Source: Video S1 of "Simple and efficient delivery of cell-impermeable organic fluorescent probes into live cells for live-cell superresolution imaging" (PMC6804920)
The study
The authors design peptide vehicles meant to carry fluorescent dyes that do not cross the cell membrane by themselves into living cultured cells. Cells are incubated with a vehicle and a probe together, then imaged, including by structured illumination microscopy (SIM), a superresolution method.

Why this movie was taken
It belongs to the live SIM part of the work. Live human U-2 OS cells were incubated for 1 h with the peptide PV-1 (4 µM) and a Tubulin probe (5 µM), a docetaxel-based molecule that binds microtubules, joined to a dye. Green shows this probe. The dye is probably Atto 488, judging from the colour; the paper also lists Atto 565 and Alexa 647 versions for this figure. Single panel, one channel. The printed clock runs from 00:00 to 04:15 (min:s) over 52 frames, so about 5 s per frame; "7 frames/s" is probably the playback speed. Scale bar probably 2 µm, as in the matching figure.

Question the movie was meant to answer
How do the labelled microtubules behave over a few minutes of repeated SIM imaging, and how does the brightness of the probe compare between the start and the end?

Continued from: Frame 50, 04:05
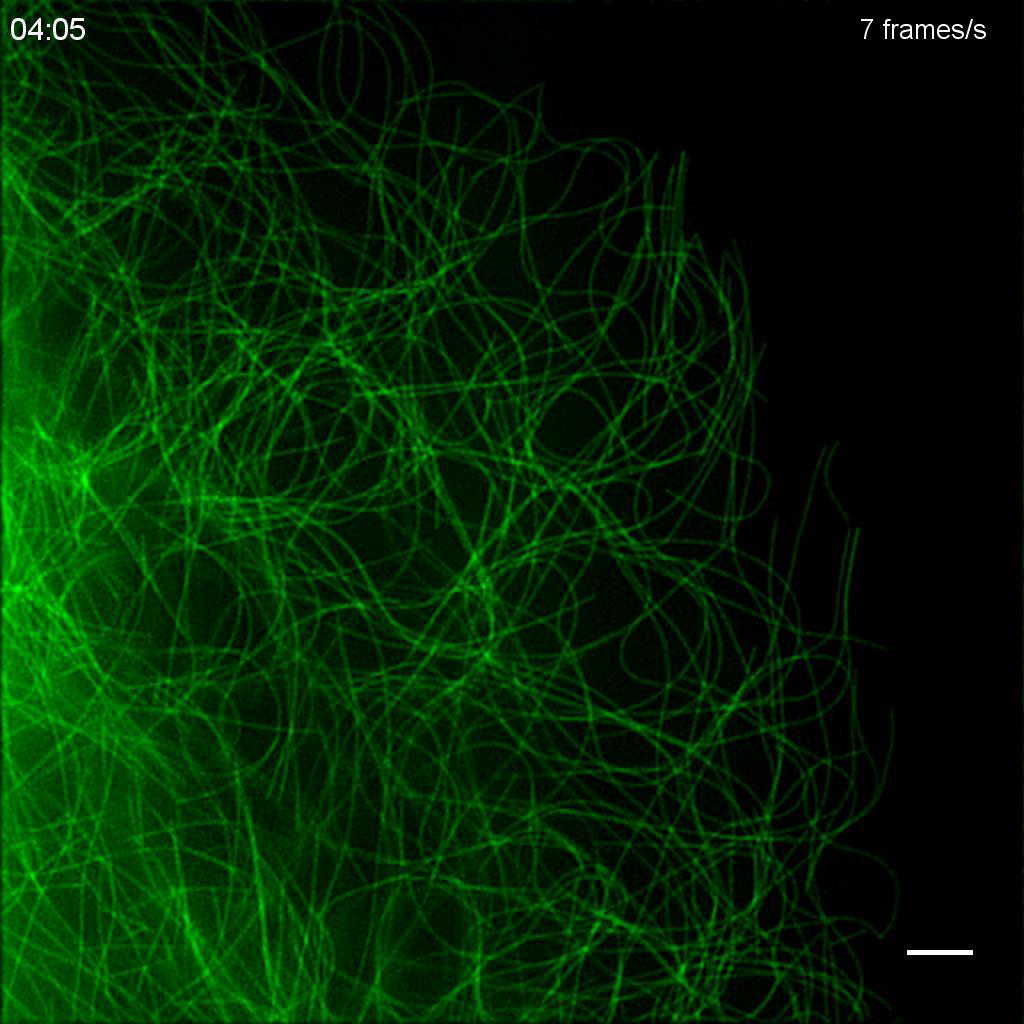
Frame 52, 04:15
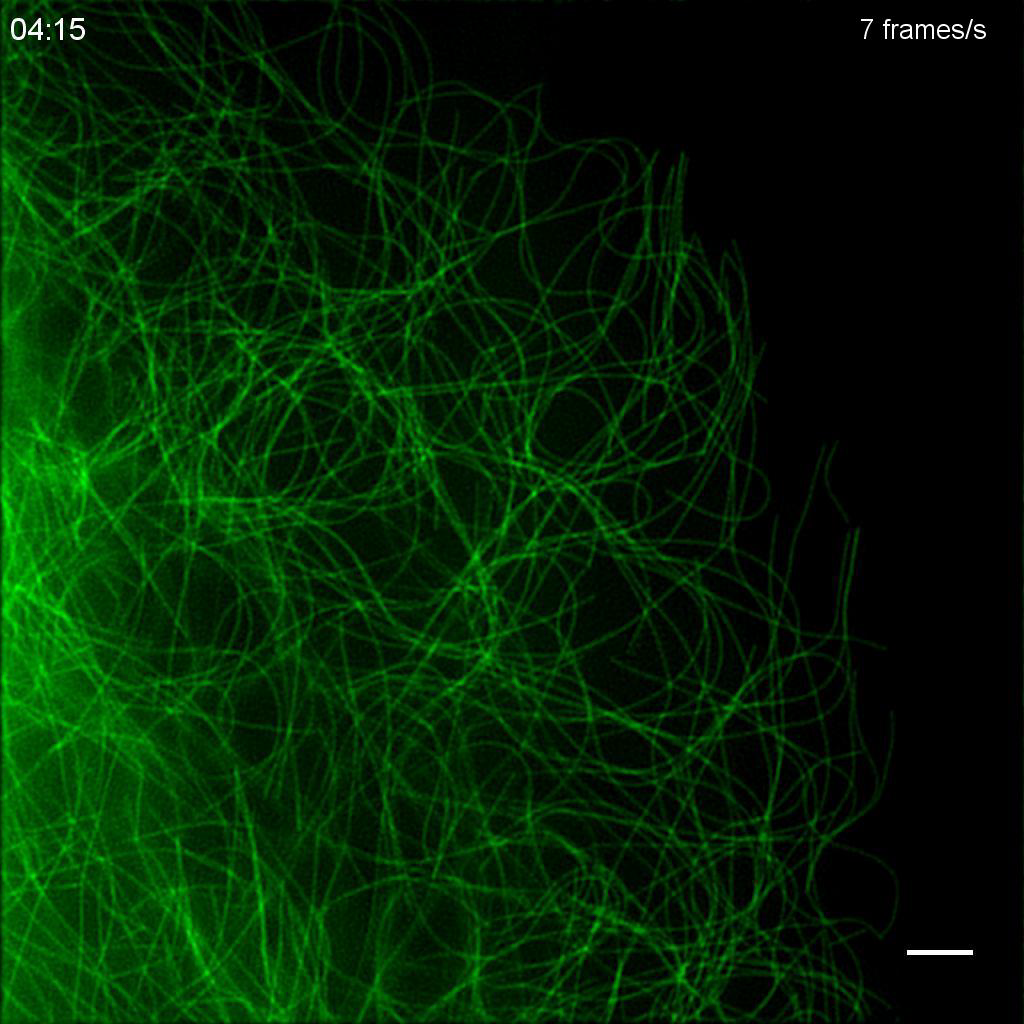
A strongly bent microtubule in the outer cytoplasm most likely snaps in these last seconds. At 04:10 its hairpin is intact, curving at the apex with a radius near 0.9 µm. At 04:15 the apex is gone and two nearly straight arms end about 0.5 µm apart, one blurred as if still moving. The arms add up to about 3.3 µm, against some 3.6 µm along the same stretch before, so nearly all the polymer is still there: breakage at the bend followed by elastic recoil explains this better than shrinkage or loss of focus. In other work, microtubules in cells broke at average curvatures near 1.4-1.5 per µm, and in a purified system breaking was concentrated where motors drove a pinned filament into a strong bend (PMC9719553); here the apex was near 1.2 per µm. Motor compression is therefore a likely cause, but a severing enzyme or light damage to the labelled tubulin could have weakened the wall.

Microtubules beside the dense focus shift slightly, while curved filaments still border the sparse patch. Marginal free ends stay put to the end, so elsewhere the polymers move and bend with little visible assembly or disassembly. Docetaxel stabilisation is likely, but needs a probe-free comparison. The probe finishes about a third dimmer than it began, with filaments still resolved, so the array as a whole survived imaging.

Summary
Microtubules in this U-2 OS cell form an interphase-like array whose filaments are repeatedly bent from within, while their outer ends neither grow nor shrink quickly. The Tubulin probe, which binds assembled polymer through its docetaxel part, shows a dense interior focus and a thin periphery of single, looping filaments at 00:00. By 00:35 deeper microtubules were bowing and regrouping. They outlined a sparse patch by 00:50-01:10, swept into new curves by 01:45, splayed by 02:20, and settled into an arc from about 03:00 that straightened briefly at 03:35 and re-formed slightly farther in. In the outer cytoplasm, one filament came free of a crossing at 02:30. A hairpin there bowed about 0.7 µm farther inward over four minutes, then most likely snapped at its apex between 04:10 and 04:15.

Motors acting on crosslinked filaments probably drive this motion, though actomyosin flow or moving organelles could contribute. The quiet ends fit the known taxane suppression of tubulin exchange. Long filaments persisted throughout, so the array was deformed, with at most rare breaks, rather than dismantled.

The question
The movie answers the question for behaviour and for displayed brightness. Labelled microtubules bend, bundle, splay and shift within seconds (00:35-01:45, 04:10-04:15), while ends at the margin show no fast growth or shrinkage. Displayed probe signal falls smoothly, by about 11% at 01:10, 22% at 02:20 and 34% at 04:15, roughly exponentially with a time constant near 10 minutes. Single filaments remain resolved, so labelling withstands 52 SIM images.

Bleaching is the likeliest cause, because filaments and interior haze lose the same fraction and the filaments stay sharp, which argues against focus drift or depolymerisation. Slow probe loss remains possible, and display scaling may distort the exact figure. Without probe-free, peptide-free or low-light controls, the movie cannot separate docetaxel, delivery and light effects.

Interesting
First, one thin marginal end creeps inward by about 0.5 µm relative to the end beside it, which barely moves apart from a shared image drift of about 0.15-0.2 µm. Most of this creep occurs before 03:30. Edge retraction would have carried both ends, so slow shortening or sliding of that one filament is more likely. Confidence is moderate, from a single pair. Marking points along the filament would distinguish sliding from shortening.

Second, microtubules curve around several rounded gaps about 3-4 µm across, including one in the outer cytoplasm visible throughout. Unlabelled organelles could hold these bends, or crosslinked loops could persist alone. The inward shift of the patch border near 03:35 weakens the idea of a rigid obstacle there. The gaps are clear, but their cause is uncertain. Organelle markers would distinguish these explanations.

Third, the hairpin's loss at 04:15 leaves two straightened arms with facing ends and about 90% of the original length, as expected from breakage under bending. In other work microtubule breaking rises steeply with curvature (PMC9719553). Confidence is moderate, since it is one event in the last frame. Whether the new ends then shrink or stay stable would be a direct test of docetaxel stabilisation. Comparing light doses, and inhibiting dynein or kinesin-1, would separate photodamage from motor forces.

